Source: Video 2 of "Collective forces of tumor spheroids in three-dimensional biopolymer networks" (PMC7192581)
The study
The authors develop a method to estimate the forces that multicellular tumor spheroids and patient-derived tumor samples exert on a surrounding 3D collagen network. They track marker beads in the gel by particle image velocimetry and compare the measured displacements with simulations of a nonlinear material.

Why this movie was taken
It is an example of the raw time-lapse data for one of two human glioblastoma cell lines. A single untreated spheroid, generated from 15,000 A172 cells, is embedded in 1.2 mg/ml collagen mixed with 1 µm polystyrene beads as fiducial markers. The gel polymerized for 1 h before imaging. Single-panel brightfield view of the spheroid's equatorial plane (5x, 0.1 NA objective), with no fluorescent channel. The large dark round object is the spheroid; the beads are in the surrounding gel. Images were taken every 5 min; the printed clock (H:MM:SS) runs from 0:00:00 to 12:04:55. Scale bar 150 µm.

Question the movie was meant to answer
Do the spheroid, its edge and the bead-containing gel around it change or move over about 12 h, and if so in which direction, where and when?

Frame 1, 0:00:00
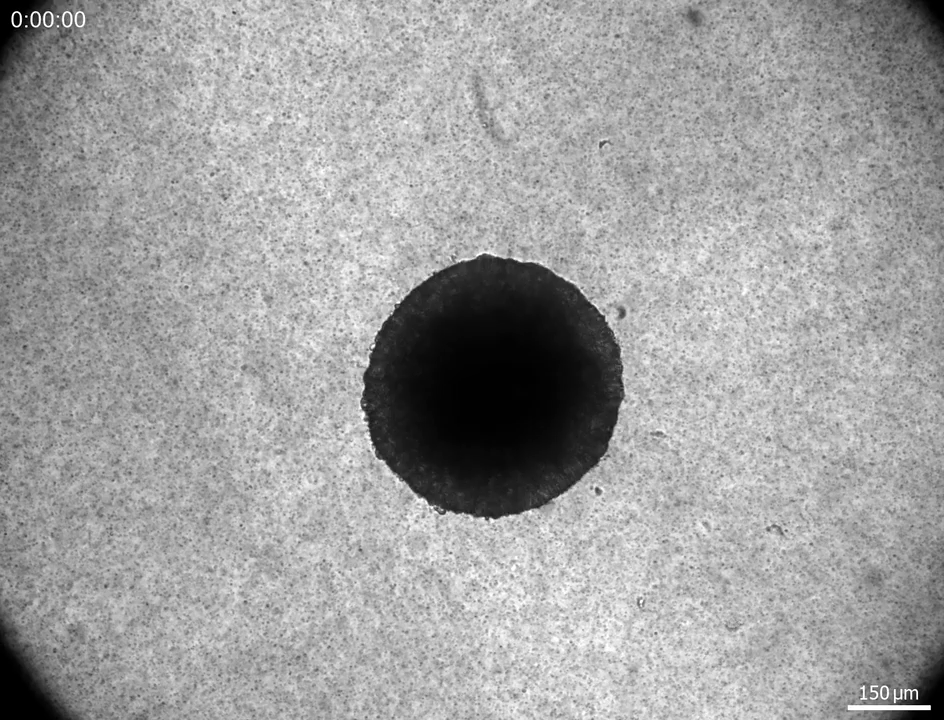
A compact ball of A172 glioblastoma cells sits in a soft, fibrous collagen gel, and the experiment asks how hard the cells, acting together, can pull on it. Within such a spheroid, cells cohere through cell-cell adhesions. From other work, outer cells grip collagen fibres through integrins, extend protrusions along them and pull by actomyosin contraction. Collagen stiffens when stretched and buckles when compressed, so the pull of many surface cells should travel far into the matrix. Beads trapped in the mesh would then move toward the spheroid, with the largest displacements close to it; invading cells might later leave along the fibres.

At the start, about an hour into gelation, the spheroid is nearly circular and roughly 470 µm across. Its centre is opaque because light must cross many cell layers, so this view says nothing about whether core cells are alive. The thinner rim shows granular, cell-scale texture, and a few rounded cells bulge at an otherwise smooth margin. No long protrusions or invading cells are resolved. The beads are spread fairly evenly up to the edge, with no visible radial alignment or dense collar. This is the reference state; some tension may already exist, since one frame cannot reveal force.

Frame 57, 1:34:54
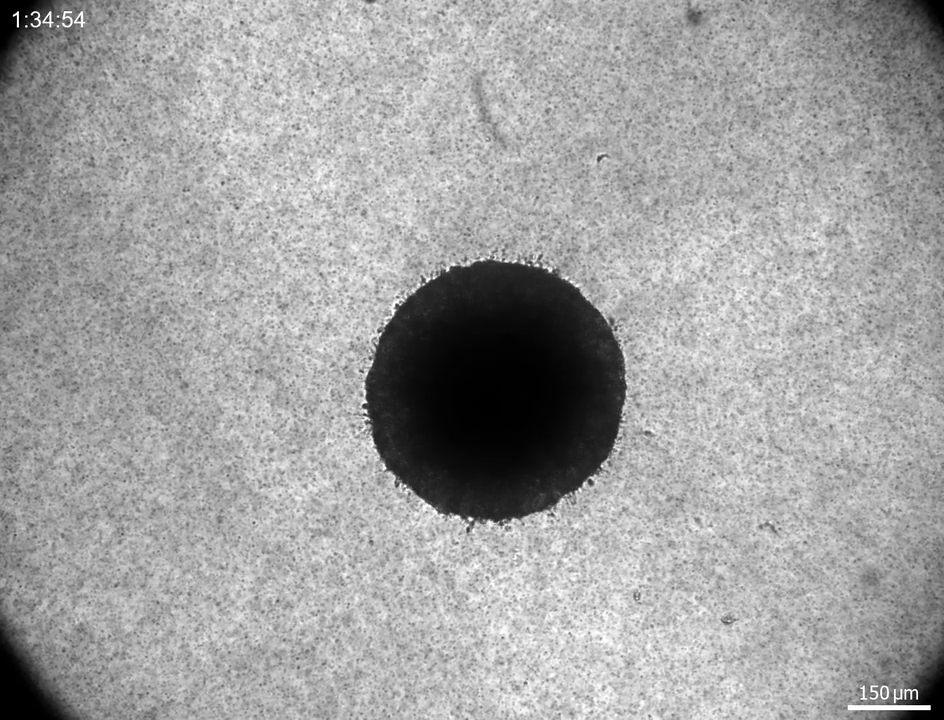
The glioblastoma cells have begun to pull the collagen inward from several sides, so the spheroid works as a collective contractile source. Particles embedded in the gel move toward it: those beside the edge by roughly 15–25 µm, with one touching the margin by the end, and several farther out by about 10–25 µm. A slight shift of the spheroid itself makes these movements look uneven, but stage drift could not make them converge. Motion hundreds of micrometres away fits tension carried along stretched fibres.

Over the first half hour, surface cells start to roughen the margin. By 45–60 minutes, short radial projections, probably cell protrusions or partly emerged cells with some gathered beads, ring much of the spheroid, reaching about 15–20 µm. Integrin-anchored actomyosin pulling on fibres probably drives the gel motion. The spheroid's diameter barely changes, so the gel is not simply following a shrinking ball. No cell has clearly detached.

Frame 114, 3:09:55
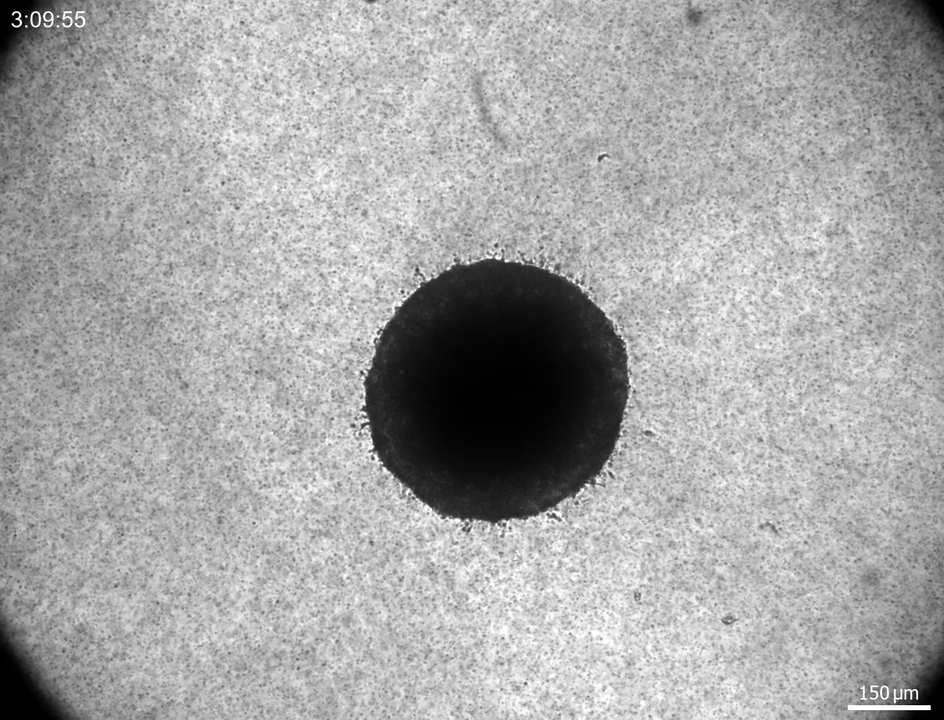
The spheroid stops reeling in collagen and then holds it, giving back only a trace, while its surface cells push further into the matrix. The inward motion, already slowing, fades out at about 2:00; by 3:10 the gel has eased back outward by roughly 1 µm on every side, a small part of the 20 µm or so drawn in before, so there is no sudden recoil. Stretched fibres have probably stiffened until their resistance balances the cells' actomyosin pull, and a slight fall in tension, or surface cells spreading outward, could give the small return. Lasting rearrangement of the fibres could also keep most of the gel in place, and displacement alone cannot separate these.

At the margin, the radial projections lengthen gradually, becoming sparser but more distinct, and the longest reach roughly 20–30 µm. Some end in rounded, refractile bodies, probably the leading parts of emerging cells, though gathered beads could look similar. The spheroid widens by about 4–5 µm in diameter, mainly on one flank, which fits surface cells spreading outward. No cell has clearly separated, so this is early invasion at most.

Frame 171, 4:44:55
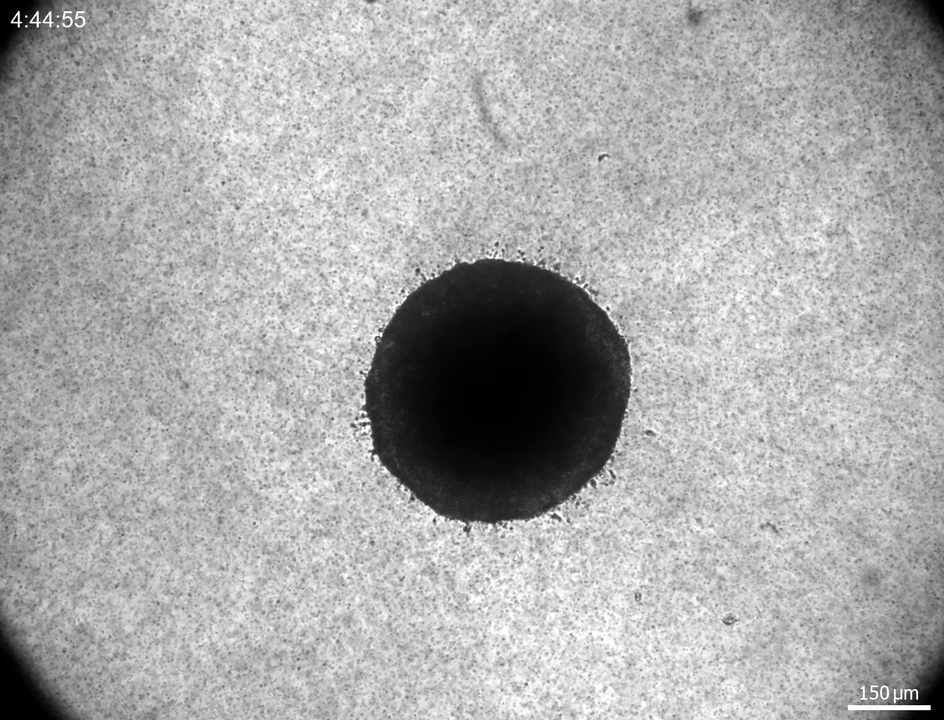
The spheroid still holds the collagen where it had drawn it, so the mechanical plateau now spans nearly three hours. The gel's net movement over these 95 minutes is under half a micrometre, with neither collective inward motion nor marked recoil. This fits surface cells keeping actomyosin tension balanced against stretched collagen, but lasting fibre rearrangement would look similar; only relaxing the cells could tell them apart.

At the margin, surface cells remodel their contacts with the matrix more than they advance. Projections on one flank gather into a denser tuft whose outermost body stands roughly 30 µm off the edge, while several along the lower edge shorten or become less distinct, probably through retraction or the body spreading over them. Small rounded bodies now look less connected to the edge, but thin links may be unresolved, so I would not call them escaped cells. The opposite flank bulges outward by about 3 µm, probably from surface-cell spreading or rearrangement, so compaction is not what holds the gel in.

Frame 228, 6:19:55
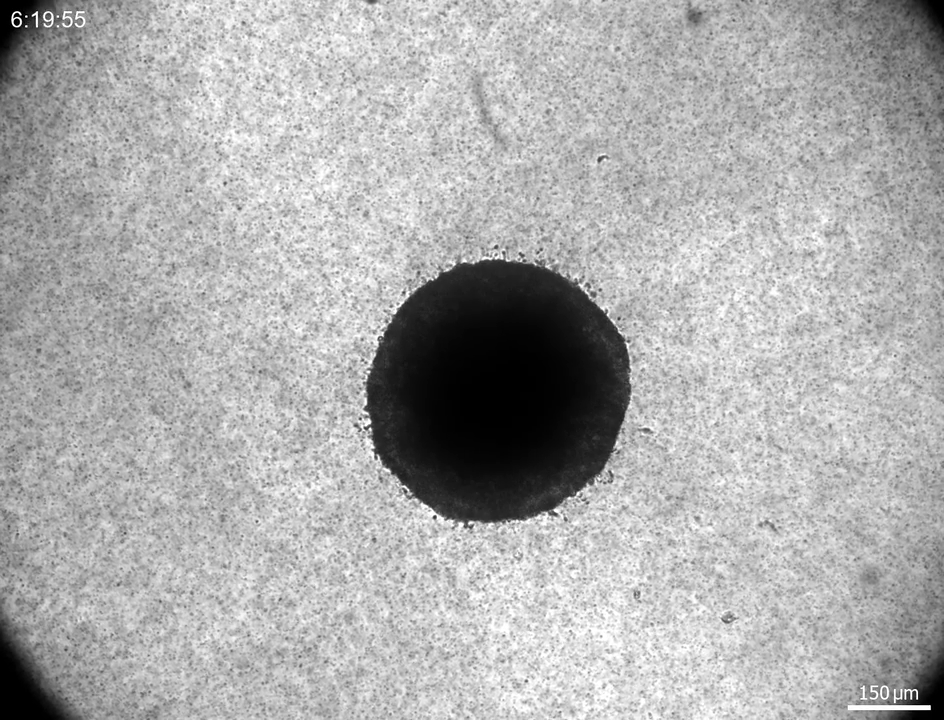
The spheroid begins reeling in collagen again after its standstill. The gel is almost still at 4:45, then moves inward faster and faster, reaching about 3–4 µm per hour by 6:20; it gains roughly 4–5 µm in all, from every side. A particle just beyond the right flank moves about 7 µm toward the spheroid, while others farther below and to the right move roughly 3–5 µm inward, and the movement is slightly larger near the edge. Renewed or strengthened actomyosin pull by surface cells is the simplest explanation. Passive creep under steady tension would be expected to slow rather than start from rest and gather pace, although bonds between fibres giving way progressively could also speed it up.

At the margin, surface structures draw in rather than advance. The tuft on the left flank and several bodies along the lower edge end closer to the spheroid and less distinct. Cells may be retracting protrusions or hauling in matrix with attached beads, so some earlier “projections” may have been gathered material rather than emerging cells. The spheroid's diameter is essentially unchanged, and no cell has clearly escaped.

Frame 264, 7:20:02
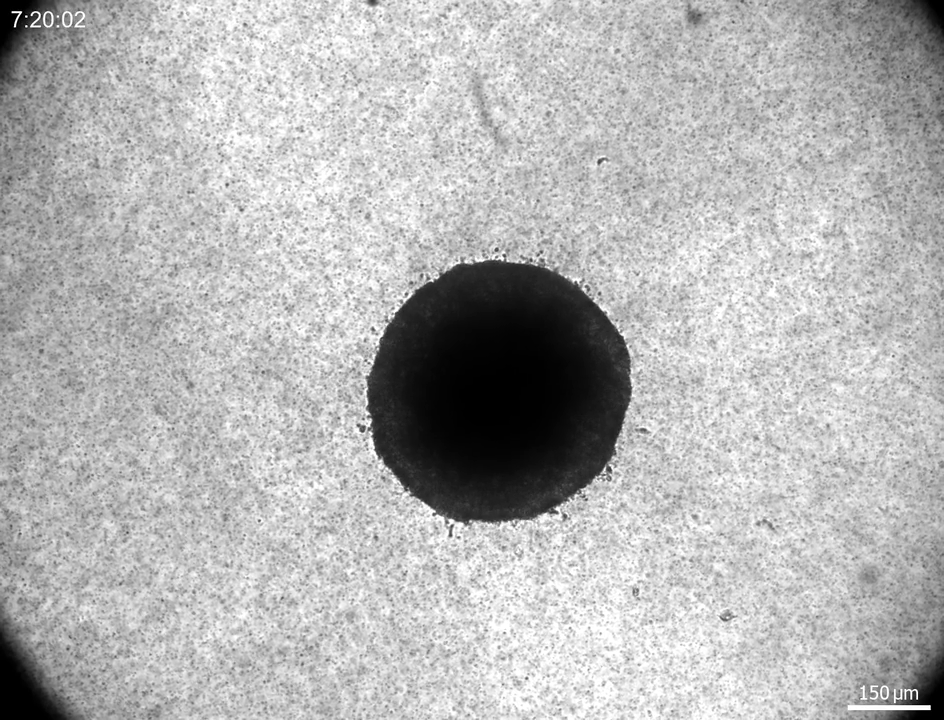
The spheroid is drawing in collagen from all sides and has quickened its pace, from about 2.5–3 µm per hour on average over the previous interval to 4–5 µm per hour now. The particle just beyond the right flank moves about 7 µm closer, those farther out below and to the right move roughly 4–5 µm inward, and one above comes down by about 4 µm. The spheroid's outline shifts only a micrometre or two and does not measurably shrink. The cells are therefore probably hauling fibres toward their surface more strongly by actomyosin contraction, although progressive fibre slippage could give the same movement.

At the margin, activity is local. On the lower left edge, a dark, elongated projection becomes distinct between about 6:40 and 7:00 and persists, reaching roughly 20–25 µm outward while the gel around it moves in. This probably marks a cell or protrusion pushing along the collagen, though gathered beads could contribute. Elsewhere, the surface bodies mostly stay close to the edge or draw nearer. Pulling thus remains collective while outgrowth stays sporadic, and no cell has clearly detached.

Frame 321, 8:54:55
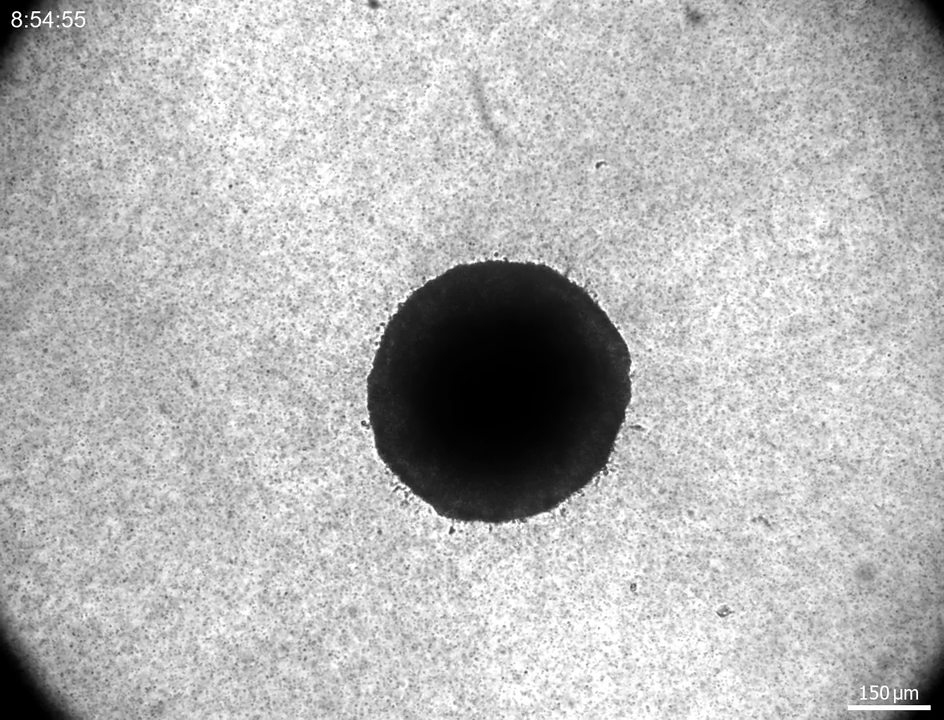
The spheroid keeps reeling in collagen from all around, and the pull is not fading. The particle just beyond the right flank moves about 10–12 µm closer. Others 300 µm or more from the edge, on opposite sides, converge by roughly 8–10 µm, and one above comes down by about 8 µm. The far particles now move about twice as fast as between 4:45 and 6:20, so simple passive creep, which usually slows under constant tension, explains this less well. Surface cells are probably raising their collective pull or repeatedly re-gripping and hauling fibres, although fibre slippage could contribute. The spheroid's outline stays constant, so compaction is not driving it.

The margin gathers matrix while a few cells probe it. By about 7:35 the dark projection on the lower left has gathered into a compact body at its outer end, joined to the edge by a thin neck. The body is then carried inward by about 7 µm, much as the gel is, so it is probably a protrusion tip or cell anchored in the collagen rather than one still advancing. Nearby, short radial spikes appear from about 7:50 and change within tens of minutes, probably fresh protrusions or beads lined up on taut fibres. No cell has clearly detached.

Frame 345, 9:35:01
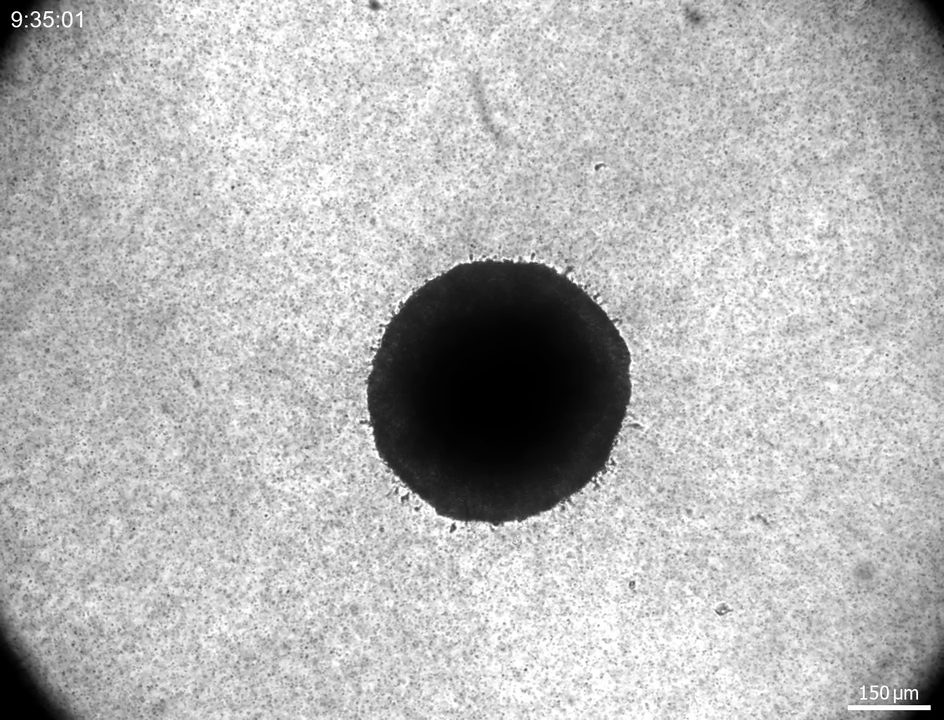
The spheroid is still hauling collagen in from several sides, at a pace similar to or slightly above that of the previous interval. The particle just beyond the right flank, the one above and the two farther below and to the right all move roughly 4–6 µm toward it in 40 minutes, without recoil. Because the spheroid's outline stays within a micrometre or two, its surface cells are probably taking up matrix by repeated gripping and actomyosin contraction, rather than the whole ball compacting.

The margin becomes more active again. Short radial spikes grow more distinct along the top and upper right from about 9:15, and several dark bodies stand out on the lower left, while the compact body at the bottom is drawn about 5 µm closer. Surface cells are probably extending new protrusions along taut fibres as they pull, although beads carried inward, or a slight focus change, could also sharpen these structures. No cell has clearly detached.

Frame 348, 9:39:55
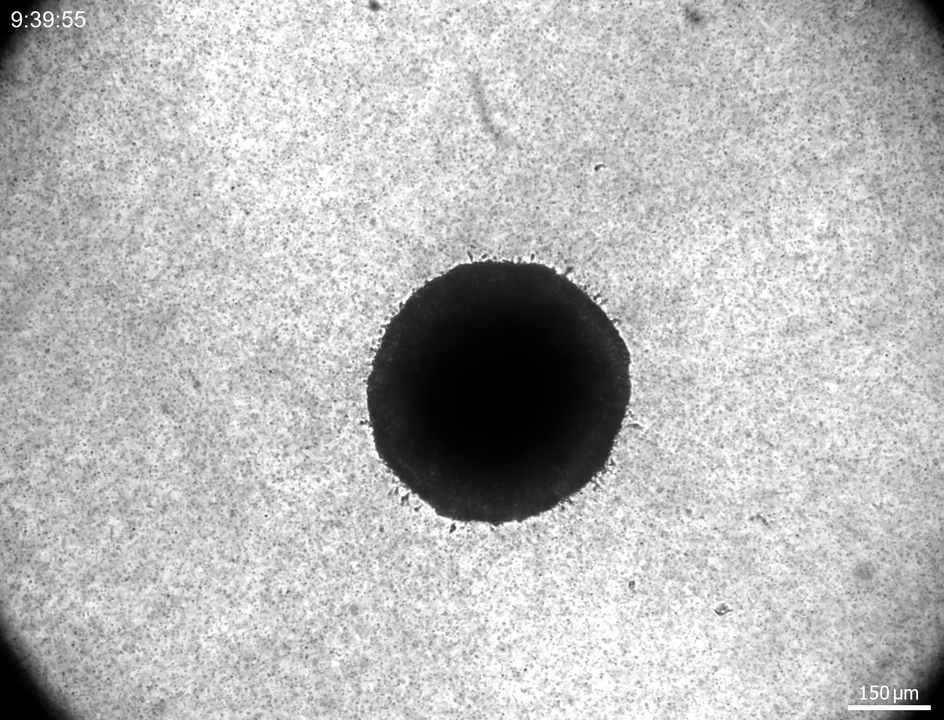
The spheroid keeps hauling collagen through these five minutes. Each embedded particle shifts too little to judge alone, but averaged over the whole gel the movement is about 0.5 µm inward, nearly equal on every side, which matches the recent pace of roughly 6 µm per hour. The cells therefore show neither a pause nor a sudden loss of grip, and their pull is smooth on the scale of minutes rather than a series of large jerks.

The spheroid keeps its outline, and most surface projections and the bodies along the lower left edge keep their positions. On the left part of the top edge, one spike lengthens from about 17 to 23 µm, and a rounded body beside it becomes more distinct. The surrounding gel is as sharp as before, so this is probably real outgrowth, at about 1 µm per minute, by a cell extending into the collagen while the matrix is drawn the other way. No cell has clearly detached.

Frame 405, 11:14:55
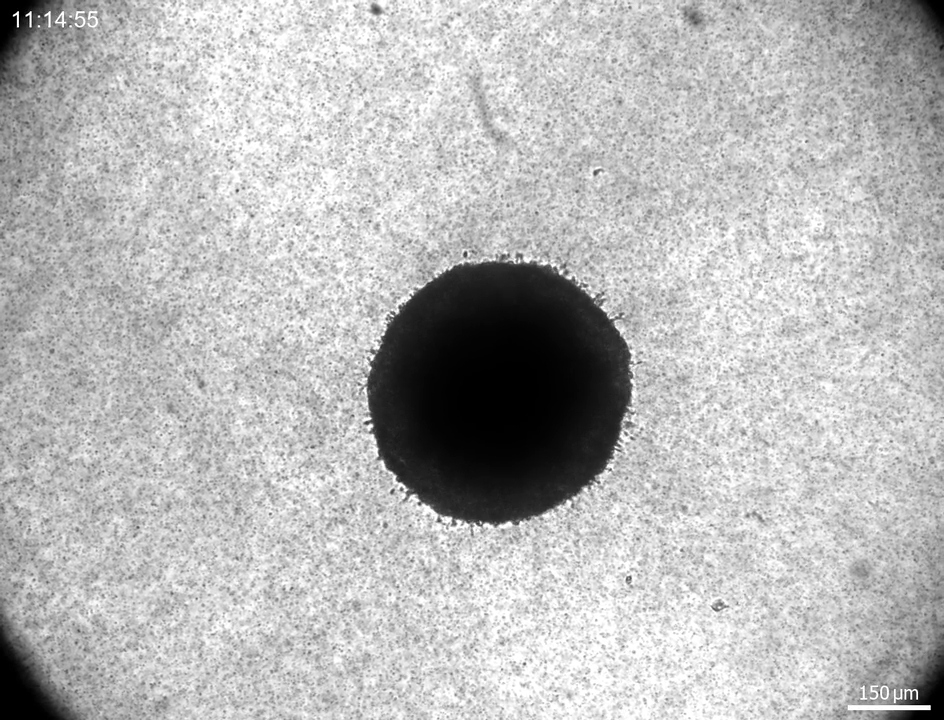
The spheroid keeps hauling collagen in from all sides, but its pull begins to ease late in this interval. Embedded particles above it, on its left and farther below and to the right move roughly 7–10 µm inward over 95 minutes; the pace holds at about 6 µm per hour until around 10:25, then falls to about 5. The particle beyond the right flank is drawn almost onto the margin. The spheroid's outline stays within a micrometre or two, so continued gripping and actomyosin pulling by surface cells, probably helped by fibre slippage, explains this better than compaction. The easing may mean that gathered, stretched collagen resists more, or that the cells pull less.

At the margin, gathering and outgrowth occur together. The bodies along the lower left and bottom are drawn against the edge, and a radial spike becomes distinct on the upper right. The spike on the left part of the top edge pushes out to nearly 30 µm by about 9:50, its dark material moving to the tip on a thinning stalk. From about 10:10 the stalk can no longer be seen, leaving a body of roughly 7 by 15 µm that stands off the margin and stays there. It is probably the leading part of a cell or a shed fragment, and the best candidate so far for something leaving the spheroid, though a thin link may be unresolved.

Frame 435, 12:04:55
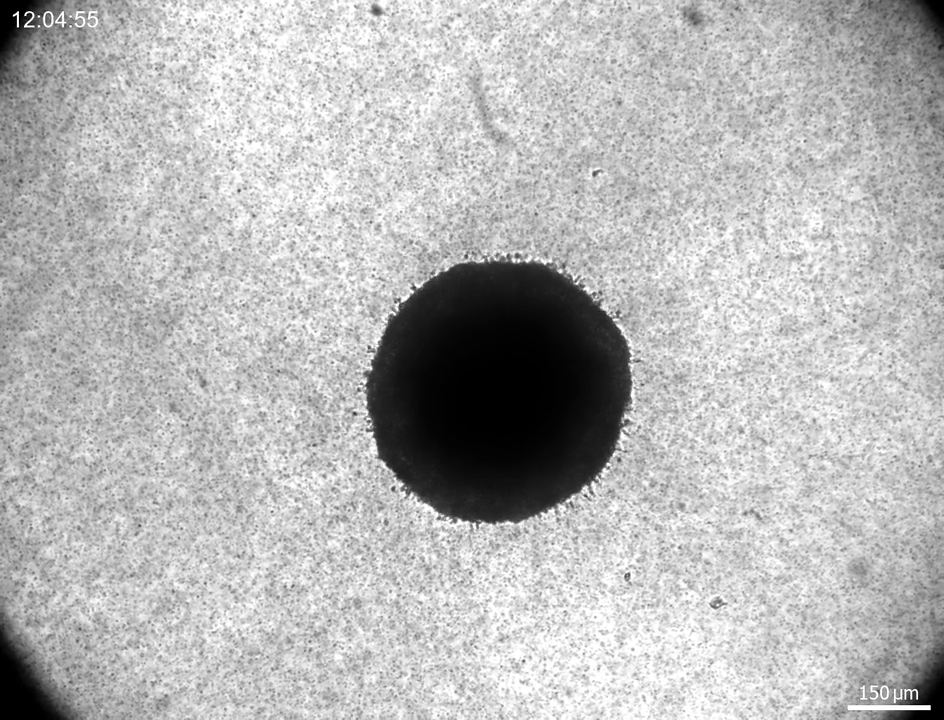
The spheroid ends the movie still hauling collagen toward itself, somewhat more slowly than in the previous interval, at about 4.5 µm per hour against a peak of more than 6. The gel moves inward by roughly 4 µm in 50 minutes, nearly equally from all sides. The spheroid's outline stays constant, so surface cells probably keep gripping and pulling fibres by actomyosin contraction, though fibre slippage may contribute. Over 12 hours, a fast initial pull gave way to a standstill with a very slight return, then to renewed hauling that built up, peaked near 9:00–10:25 and eased.

At the margin, surface cells keep turning over their contacts. Short spikes become more distinct on the lower right from about 11:30 and persist, while the upper-right spike becomes shorter and less distinct, so it was not sustained outgrowth. A small dark body now stands about 20–25 µm off the left flank, possibly a protrusion tip or a bead cluster. The body that came off the top edge is carried back toward the margin with the gel and shrinks in view, so it does not migrate away. This spheroid thus pulls strongly on its matrix well before any sustained invasion.

